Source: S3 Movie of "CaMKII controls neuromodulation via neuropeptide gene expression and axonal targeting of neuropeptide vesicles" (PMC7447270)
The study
The authors culture hippocampal neurons from newborn mice with floxed alpha- and betaCaMKII genes. Active Cre removes both kinases (DKO); inactive Cre gives the control (WT). They ask what CaMKII does in the trafficking and secretion of dense-core vesicles, which carry neuropeptides and neuromodulators.

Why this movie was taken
It belongs to the tests of vesicle transport along axons before, during and after electrical stimulation. A small share of neurons in a dense culture express NPY-mCherry, which labels dense-core vesicles, and membrane-bound GFP, which outlines the cell. Magenta is presumably NPY-mCherry and green the GFP; the caption does not state the colours. Top panel WT, bottom panel DKO. Live imaging at 17-18 days in culture, room temperature, one frame per second, clock from 0 to 120 s. The strip below is a timeline: a magenta marker shows the current time and cyan bars show stimulation (16 one-second bursts at 50 Hz, 0.5 s apart, after 30 s of baseline). Scale not given.

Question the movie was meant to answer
How do labelled vesicles move along the axon before, during and after stimulation, and do WT and DKO differ?

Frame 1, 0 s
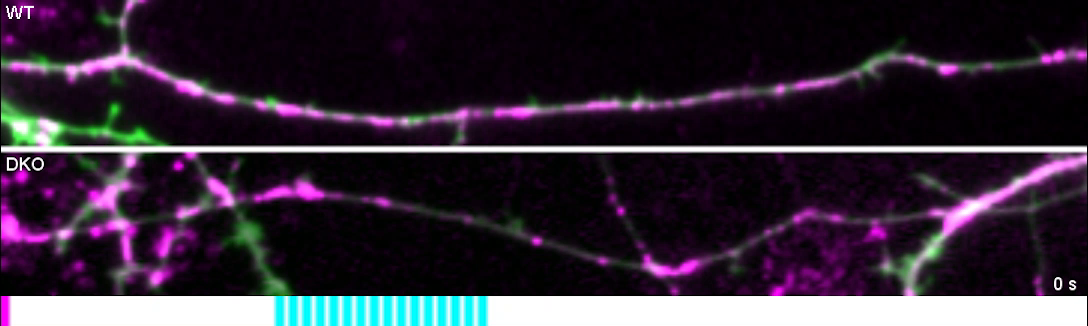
Dense-core vesicles carry neuropeptides out of the soma, and kinesin and dynein motors haul them in both directions along axonal microtubules. In other work on hippocampal neurons, many vesicles circulate past release sites, some pause at them, and prolonged high-frequency firing raises calcium enough to fuse a small fraction. CaMKII, activated by that calcium, could alter motor attachment, vesicle capture or release. The 50 Hz bursts test whether activity changes traffic, and the DKO axon tests whether that traffic needs the kinase.

Both axons are now at baseline, 30 s before stimulation, and already stocked with cargo. In the WT axon, NPY-mCherry runs as closely spaced puncta and elongated clusters along nearly the whole GFP-outlined shaft, which bears short side protrusions. In the DKO axon, smaller puncta are separated by stretches of nearly bare membrane, with larger accumulations near a bend and where neurites cross. The larger accumulations are probably several unresolved vesicles, perhaps held at boutons, though crossing neurites may add cargo of their own.

The sparser DKO loading is one axon against one, and expression may differ, so it does not establish a CaMKII effect. A single frame cannot separate moving from parked vesicles; the next seconds should.

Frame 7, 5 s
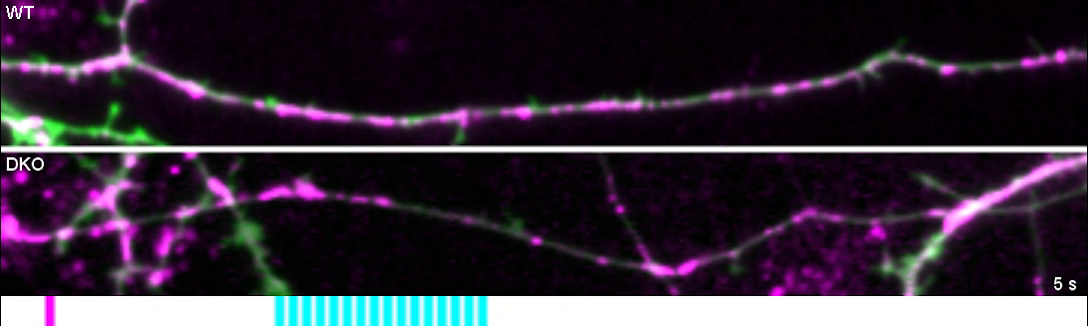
Before any stimulation, motors are already moving cargo along the WT axon, so this traffic does not depend on the evoked bursts. Near the left branch point, an elongated NPY-mCherry punctum leaves its place between two large clusters within the first second. Label then appears beside the short side protrusion and joins the cluster there by about 2 s, leaving the vacated stretch mostly bare. At the far end, a punctum beside the bright far one sets off toward the bend from about 4 s. These are probably single vesicles or small groups on microtubule runs, although in so crowded a shaft identity is inferred. The soma's position is unknown, so kinesin and dynein cannot be told apart. The two large clusters hold their positions, which suggests a parked pool that mobile vesicles join or pass.

The DKO axon moves cargo too. A faint punctum emerges from the large deposit at 2-3 s and runs down the shaft, nearing the first isolated bright punctum by 5 s. The large deposits and isolated puncta stay put, so directed transport here does not need CaMKII, while a parked pool exists in both genotypes.

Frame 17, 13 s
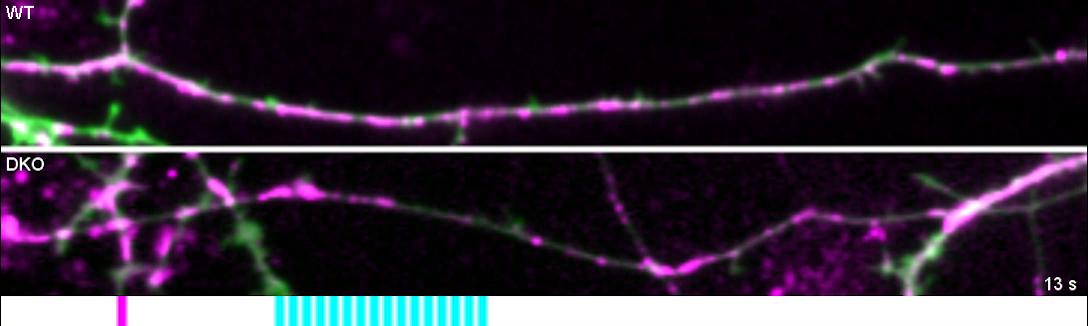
Unstimulated WT vesicles run long distances, and parked clusters need not stop them. The NPY-mCherry cargo that left the far punctum at about 4 s crosses the nearly bare stretch in roughly 7 s and overlaps the parked punctum beyond the bend at 10-11 s. By 12-13 s bright label comes out on the other side at the same pace while the parked punctum stays behind, so the runner most likely passed straight through. Mid-axon, label briefly bridges two clusters at about 7 s and then separates, and from about 8 s a punctum creeps away from a parked cluster toward the bend. Label also extends into the downward side process at about 11 s, and by 13 s a separate spot lies further along it, so cargo probably enters this process, which may be a short branch.

In the DKO axon, the punctum that left the large deposit reaches its bright neighbour by about 9 s, and faint label comes out beyond it from 11 s. At the junction where the thin neurite meets the axon, a small punctum begins to leave the deposit toward the far bend from about 10 s. Carriers therefore step past parked cargo without CaMKII as well.

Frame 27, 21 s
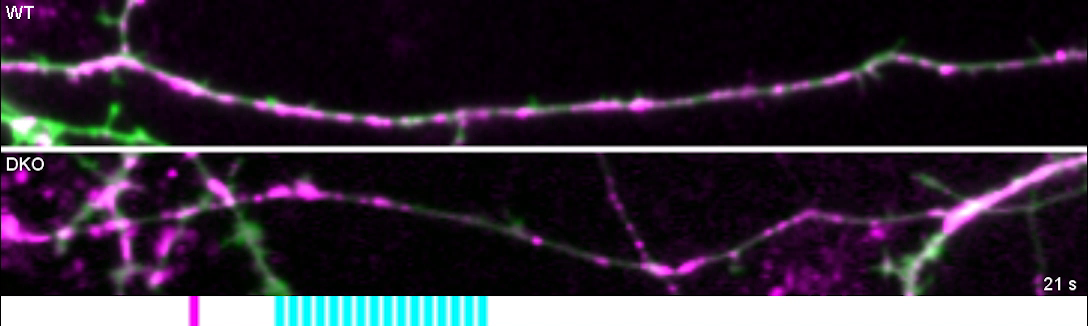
Still unstimulated, a WT carrier continues its long run back through the bend while slower cargo is exchanged among mid-axon stops. The bright punctum that passed the stop beyond the bend rounds the bend at about 15-17 s and reaches its other side by 19-21 s without a visible halt, as a processive motor-driven run would. Mid-axon, a punctum between two clusters disappears from the gap by 15 s as the far cluster extends toward it, probably by running in. Farther along, two adjacent clusters are bridged at about 20 s. By 21 s one is dimmer and the other, beside a small protrusion, is brighter, most simply because cargo was handed along the shaft.

The DKO axon now makes its own sustained run. The punctum that left the junction deposit comes clear of it by 14-15 s, passes the small side process at about 17 s and climbs steadily to the far bend by 21 s. Fainter material between the two isolated bright puncta creeps toward one of them, and on the thin neurite the lowest punctum of a row shifts toward the junction and stops. Long directed transport at rest thus does not need CaMKII.

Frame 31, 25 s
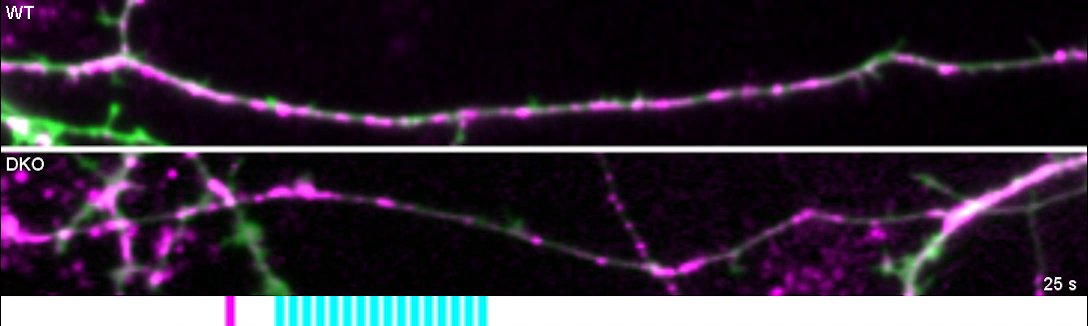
Still before stimulation, the WT axon moves vesicles both ways through the same stretch of shaft at once, as expected if kinesin and dynein work on shared, uniformly oriented microtubules. An NPY-mCherry punctum leaves the mid-axon cluster beside the protrusion toward the bend at about 22 s, crosses a nearly bare gap and reaches the next cluster by 24-25 s. A brighter, slower group sets out behind it from the same cluster. In the opposite direction, the carrier that came from beyond the bend slows beside a dim punctum at 22-24 s, then moves on past it by 25 s. A bright punctum between these runs stays parked throughout, so motion is set vesicle by vesicle, not by bulk drift of the axon.

In the DKO axon, the carrier from the junction reaches the bend at about 22 s, overlaps the label already sitting there and creeps along it, more slowly than on the approach. The brightening at the bend is therefore an arrival from the junction side. Slowing at a loaded site is seen in both genotypes.

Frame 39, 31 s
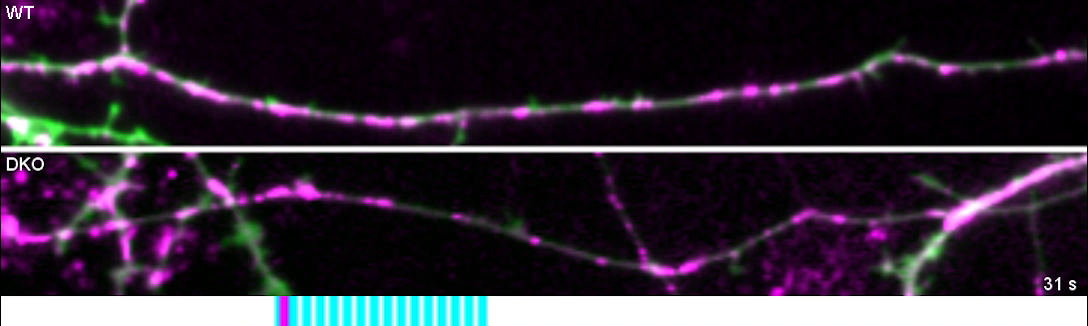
Both axons end their baseline and enter the first bursts with no visible change in traffic, so the new motion is best read as a continuation of unstimulated transport. In WT, carriers from both sides meet at a parked punctum mid-axon at about 28 s. Label then comes out on both sides: inward cargo reaches the dim stop next door by 31 s, while a fast carrier heads on toward the bend. Because both slopes continue across the meeting point, they probably passed each other and the parked cargo. The slower group from the protrusion-side cluster reaches the next stop toward the bend by 30 s.

The DKO axon carries several vesicles at once, all in the same direction along the axon. The carrier beyond the far bend draws up to a parked punctum by about 30 s. On the sparse stretch, a faint vesicle that had paused past the first isolated punctum resumes its run at 27-28 s. Another leaves the large deposit at 25 s and joins that isolated punctum by 31 s, while one arrives from the crossing neurites toward the deposit. One second of stimulation is too short to judge capture or fusion in either genotype.

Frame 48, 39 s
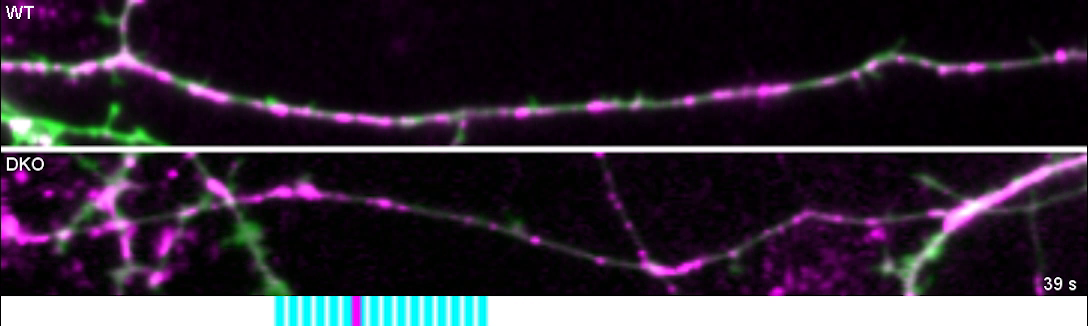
During the first several 50 Hz bursts, WT motors keep moving vesicles both ways, with no visible general arrest or surge. On the stretch approaching the bend, outward and inward NPY-mCherry groups meet at about 34 s. They separate again, and by 38-39 s a punctum stands alone on the inward side while other cargo lies closer to the bend, which fits two groups passing on the same shaft. The fast outward carrier rounds the bend at about 33-34 s, overlaps the stop beyond it at 36 s and comes out on the far side. There, at about 38 s, it meets a second carrier that left the far punctum at 30 s and is heading inward. Opposing runs during the bursts suggest that the evoked activity has not simply captured mobile vesicles.

The DKO axon behaves the same way. The carrier beside the punctum beyond the far bend waits until about 35 s, then runs on toward the thick process, so that site's dimming is a departure, not release. On the sparse stretch, a vesicle keeps advancing past the small side protrusion. Another emerges beyond the first isolated punctum and halts from 35 s, a pause also common at baseline.

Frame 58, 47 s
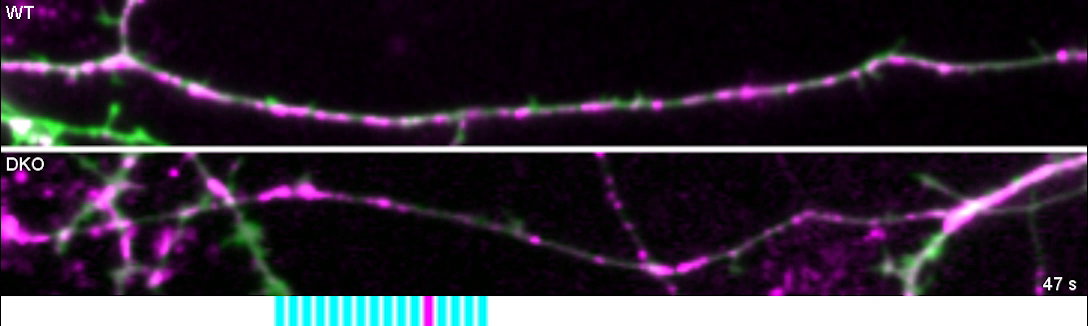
Bursts continue, and WT vesicles still run both ways past parked sites, so repeated calcium entry has not imposed a general arrest here. Beyond the bend, the two NPY-mCherry carriers that met at 38-39 s draw apart by 40 s. The outward one crosses the sparsely loaded shaft, reaches the far punctum by 43-44 s and appears beyond it by 45 s. The inward one overlaps the parked punctum at 42-43 s, then comes out toward the bend from 44 s and reaches it by 47 s. The parked punctum keeps a bright core throughout, which fits a tethered pool that passing vesicles need not join. On the other side of the bend, a lone punctum creeps steadily away from it, several times more slowly, while the elongated cluster loosens and dims. Dispersal probably explains that dimming, but some fusion is possible.

In the DKO axon, the carrier beyond the far bend passes a parked punctum at about 40 s and runs steadily toward the thick process. On the sparse stretch, one vesicle reaches a bright isolated punctum by about 46 s, while another stays paused. Directed runs thus persist through the bursts without CaMKII.

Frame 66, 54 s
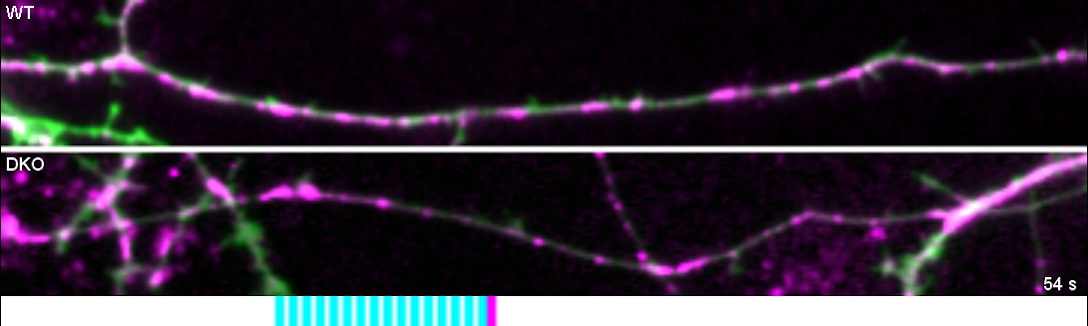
The stimulus train ends with WT vesicles still moving both ways, so the complete set of bursts has not arrested traffic in this axon. The NPY-mCherry cargo that came inward past the stop beyond the bend runs on from the bend at 47 s and reaches a parked punctum beside the short protrusions by about 51-53 s, leaving the bend dim. Because this cargo can be followed leaving, transport explains that dimming better than secretion. Farther back, label spreads from a large cluster toward the bend by 50 s and reaches a parked punctum at 51 s, while the cluster re-condenses. The slow mid-axon punctum slows further beside a small protrusion from about 50 s, perhaps held there, though it still inches along and baseline vesicles paused too.

In the DKO axon, the carrier that left the junction deposit at about 10 s reaches the thick process by about 54 s. It has run and paused along the shaft, by a paused baseline site and on through nearly all the bursts. On the sparse stretch, the vesicle paused since 35 s resumes toward the junction at 51 s. The large deposits and isolated bright puncta hold. Any delayed capture or recovery would have to appear in the post-stimulus period now starting.

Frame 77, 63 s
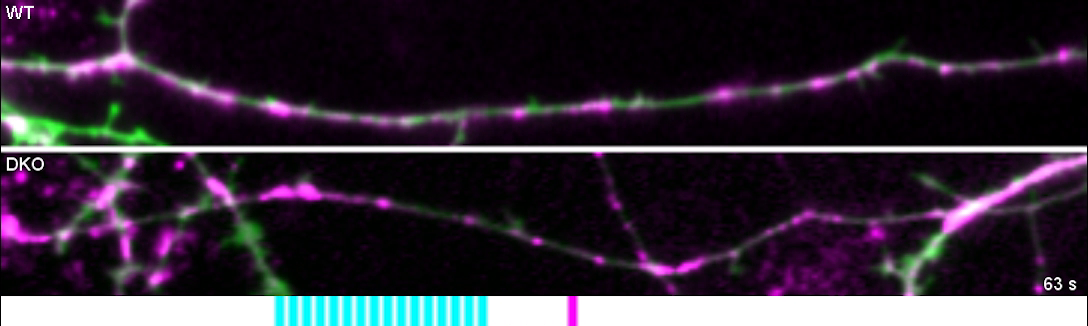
The WT axon keeps trafficking vesicles after the bursts end, with no visible delayed arrest in these first 9 s. Near the branch point, NPY-mCherry cargo moves outward from the first stop and reaches the next cluster by about 58 s. From the other side, label leaves a farther cluster and runs toward the branch point at 59-61 s, so the chain of puncta seen at 60 s holds cargo arriving from both directions. A persistent pool remains at the branch point, so probably only some vesicles engage motors there. The slow vesicle held beside the mid-axon protrusion leaves at 56-58 s and joins the neighbouring cluster, so that delay was a brief pause. Slight defocus makes the broader WT dimming at 63 s unsafe to read as secretion.

In the DKO axon, the small punctum on the sparse stretch is a vesicle in sustained transit. Having left its pause site at 51 s, it runs steadily down the shaft toward the side protrusion through 63 s. A fainter one travels ahead of it, between the two isolated bright puncta. Both go toward the junction, and the large deposits stay parked.

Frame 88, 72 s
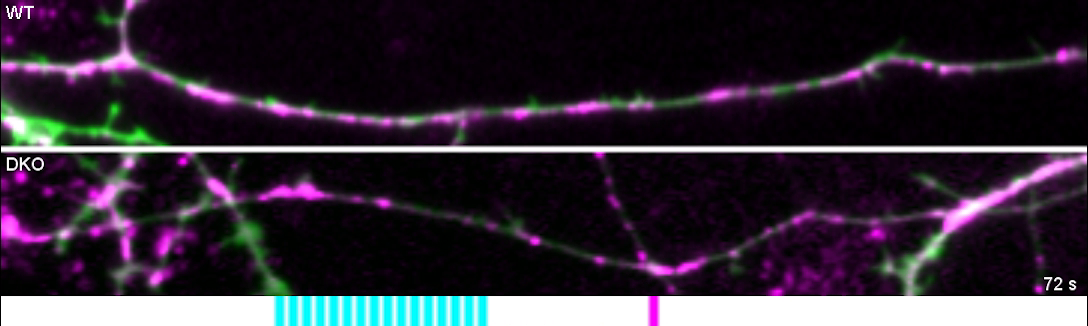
In the WT axon, motors keep carrying vesicles both ways 18 s after the bursts, so the extra time reveals no delayed arrest here. On the approach to the bend, a faint NPY-mCherry punctum runs away from it and reaches the next large cluster by about 66 s. Faint label then continues on the inward side to about 72 s, so the vesicle probably went past. In the opposite direction, label gathers at the stop beside the short protrusions at 68 s, rounds the bend at 69-70 s and lies just short of the stop beyond it by 72 s. Behind it, a bright punctum that had held for several seconds moves up to join the protrusion-side stop by 72 s. This pause followed by departure fits reversible tethering, much as at baseline. WT puncta sharpen again after 63 s, so defocus best explains that dimming.

In the DKO axon, the vesicle crossing the sparse stretch advances to a point just before the small side protrusion by about 68-70 s and pauses there. The fainter one ahead of it reaches the edge of the junction deposit by about 70 s. The large deposits stay parked, so cargo passes along a largely static background without CaMKII.

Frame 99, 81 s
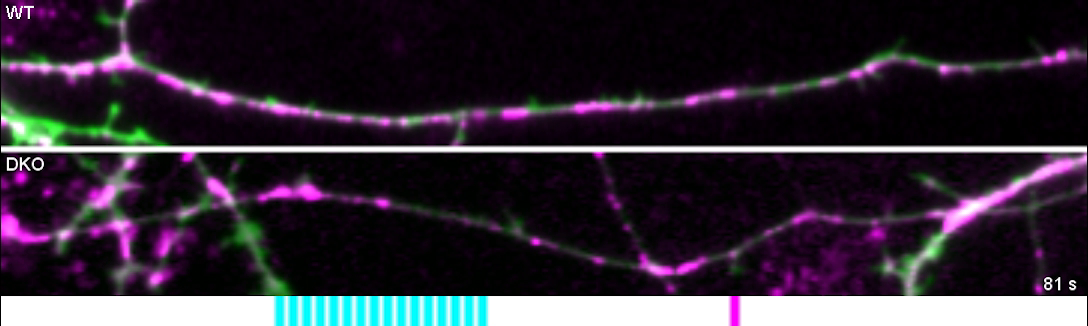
WT motors are still driving quick, separable runs nearly half a minute after the bursts, so no late arrest has developed in this axon. The small NPY-mCherry punctum that rounded the bend overlaps the parked stop at 73-74 s and comes out on its outward side at 75 s. It then crosses the sparsely loaded shaft and draws up beside the bright far punctum at 81 s. Its pace is much the same before and after the stop, so the simplest reading is one carrier passing a parked pool that keeps its core, as carriers did at baseline and during the bursts. Identity during the overlap is inferred. Nearer the branch point, an elongated cluster spreads into a chain of puncta, and another mid-axon cluster sheds cargo toward the branch point from about 79 s.

In the DKO axon, the punctum nearest the junction on the thin neurite merges with the junction deposit. The vesicle on the sparse stretch remains paused just before the side protrusion, while at 79-80 s a faint one leaves the bright punctum beyond it toward the junction. Pauses and departures therefore mix on this axon much as in WT.

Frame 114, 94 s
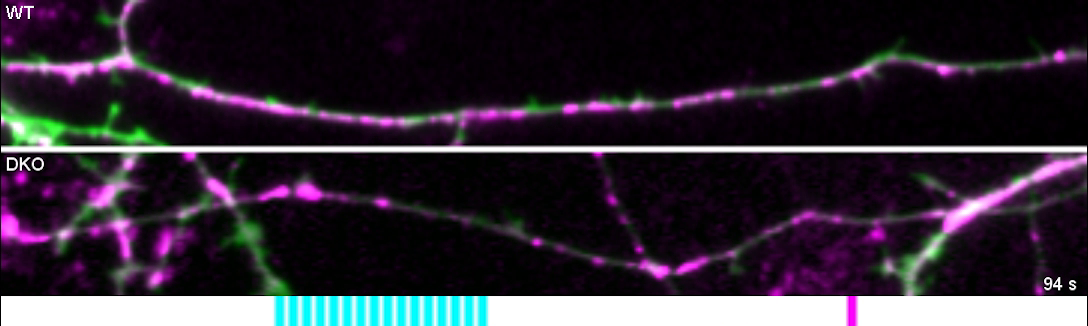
In the WT axon, vesicles leave a cluster near the branch point in both directions, about 30-40 s after the bursts, so motors are still drawing on this pool with no late arrest. NPY-mCherry first spreads toward the branch point and gathers closer to it by 85 s. By 88 s it has broken into a chain, and by 90 s a smaller punctum remains while the next cluster outward has grown, probably by receiving some of this cargo. That second cluster then thins into a string of puncta running away from the branch point by 94 s. Redistribution accounts for the dimming better than secretion. At the far end, the carrier that drew up to the far punctum appears beyond it by 84 s. At the bend, a broad, dim group creeps outward toward the stop.

The DKO axon makes two clear runs toward the junction. One vesicle leaves its pause before the side protrusion at 83 s, passes the bright isolated punctum at about 87 s, then turns back briefly after 91 s. Another, ahead of it, passes the next isolated punctum at about 88 s and nears the junction deposit by 94 s. The parked puncta hold their places, and both large deposits separate more clearly into parts, so static pools and moving cargo coexist without CaMKII.

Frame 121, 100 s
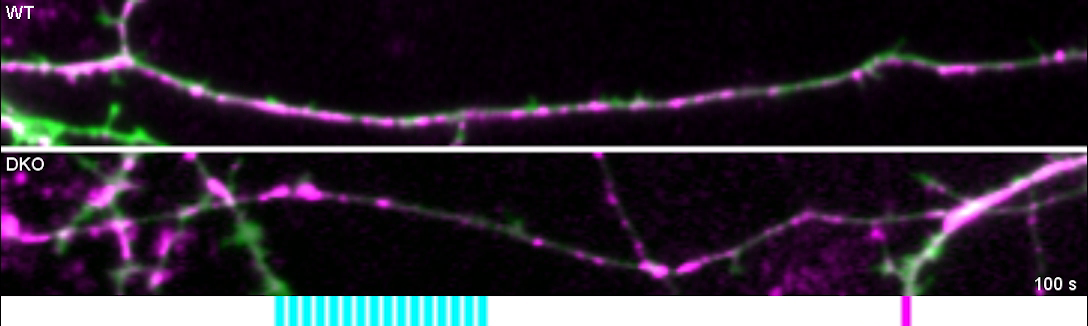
In the WT axon, about 40-46 s after the bursts, motors clear one mid-axon pool and refill its neighbourhood, so stops are still exchanging cargo. NPY-mCherry gathers where the downward side process joins the shaft by 96 s, passes it as a bright elongated group by 98 s, and moves on toward the branch point by 100 s. The cluster it probably came from dims, so departure explains that loss better than fusion. Meanwhile a bright punctum on the bend side of a small protrusion crosses the bare stretch and draws up beside the protrusion-side cluster at 100 s, leaving smaller puncta behind. At the bend, a fast punctum rounds it at 96-98 s and overtakes slower cargo reaching the stop beyond. That stop lengthens outward at 99-100 s, probably because the fast carrier is already coming out.

In the DKO axon, the vesicle that passed the bright isolated punctum and briefly turned back resumes its course toward the junction from about 95 s, more slowly than before. The one ahead of it reaches the junction deposit by about 97 s. Reversal followed by renewed progress suggests opposing motors on one vesicle, and it happens without CaMKII.

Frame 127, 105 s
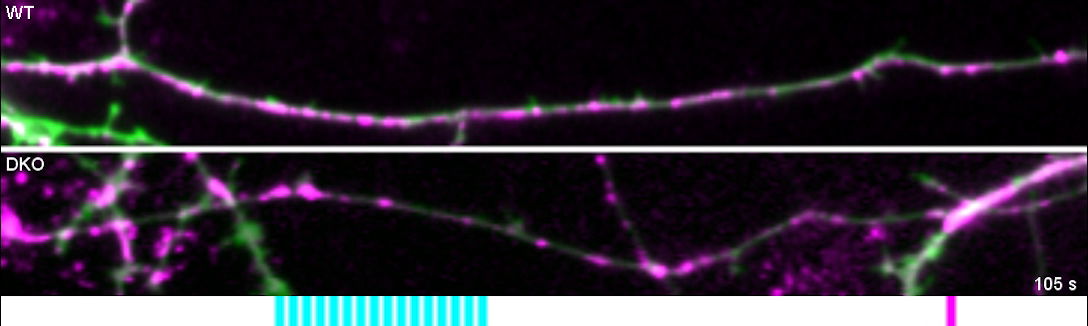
About 50 s after the bursts, a WT carrier completes another long outward run, and its speed sets it apart from slower cargo on the same track. The NPY-mCherry punctum that rounded the bend at 96-98 s comes out of the stop beyond it at 100 s and crosses the far stretch. It reaches the bright far punctum at 104-105 s, enlarging it for a moment. The stop therefore dims partly because a visitor moved on, not because its own pool fused. Slower label remains near the stop as a second compact punctum, leaving the middle stretch nearly bare at 105 s. The two speeds may reflect different motors or motor numbers, or resistance from tethers.

The DKO axon shows traffic in the opposite direction. A faint punctum leaves the junction deposit at about 103 s and runs back along the shaft, meeting the slow inbound vesicle beside a parked punctum by 105 s. Label on a thin neurite beyond the thick process also moves up to its crossing with the axon by about 103 s, and a punctum then lies farther out along the axon as fainter label emerges from beside the thick process. Overlapping neurites leave open whose vesicles those are.

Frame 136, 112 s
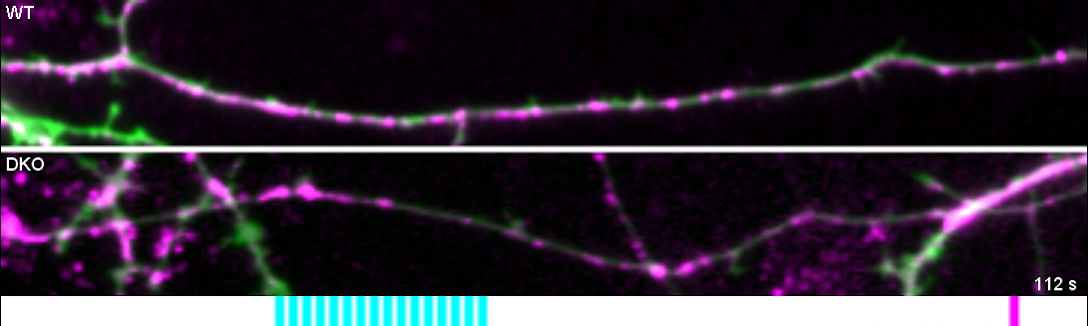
Nearly a minute after the bursts, slow WT cargo moves outward along the far stretch, with no fast carrier beside it. The outer of the two NPY-mCherry puncta near the stop spreads outward from 106 s, leaving a faint residual punctum. By 108 s an elongated group lies on the formerly bare shaft. It lingers there to about 110 s and then condenses farther out by 112 s. Cargo dispersing into a loose train suggests several vesicles with separate motors, each detaching or pausing on its own, and slowing on bare shaft shows that pauses need not occur at established stops. Mid-axon, label gathers where the downward side process joins by 111 s.

The DKO axon runs both ways. From about 109 s one vesicle leaves the large deposit toward the first isolated punctum, while another leaves a bright isolated punctum in the opposite direction, passing the side protrusion by about 112 s. A third moves from the neighbouring parked punctum toward the junction. Beyond the thick process, a faint punctum runs outward and stops at a neurite crossing by about 108 s. Directed movement in both directions thus occurs without CaMKII.

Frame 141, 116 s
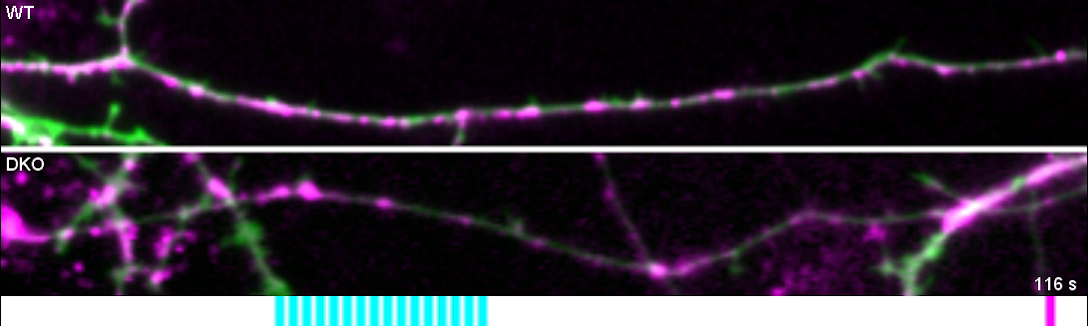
About a minute after the bursts, the slow WT group on the far stretch picks up speed outward after its slower spell, so the slowing was not capture. From 112 s the NPY-mCherry group spreads outward along the shaft, and by 115-116 s it has condensed just short of the bright far punctum, while the residual punctum left behind stays put. More motor engagement after a brief detachment or tug-of-war is a likely cause. Mid-axon, a bright punctum dims as the stop beside the neighbouring small protrusion brightens, probably receiving some of its cargo.

In the DKO axon, one vesicle runs quickly back along the sparse stretch, away from the junction, and joins a faint parked punctum by 115 s. Another, from the large deposit, comes the other way and reaches the first isolated bright punctum at about the same time. NPY-mCherry also clears from a short segment of the thick process, leaving GFP-marked membrane between two loaded stretches, most likely because vesicles moved apart within this process, which may not be axonal. The main deposits hold; defocus at 116 s makes the dimmer small puncta unsafe to read as release.

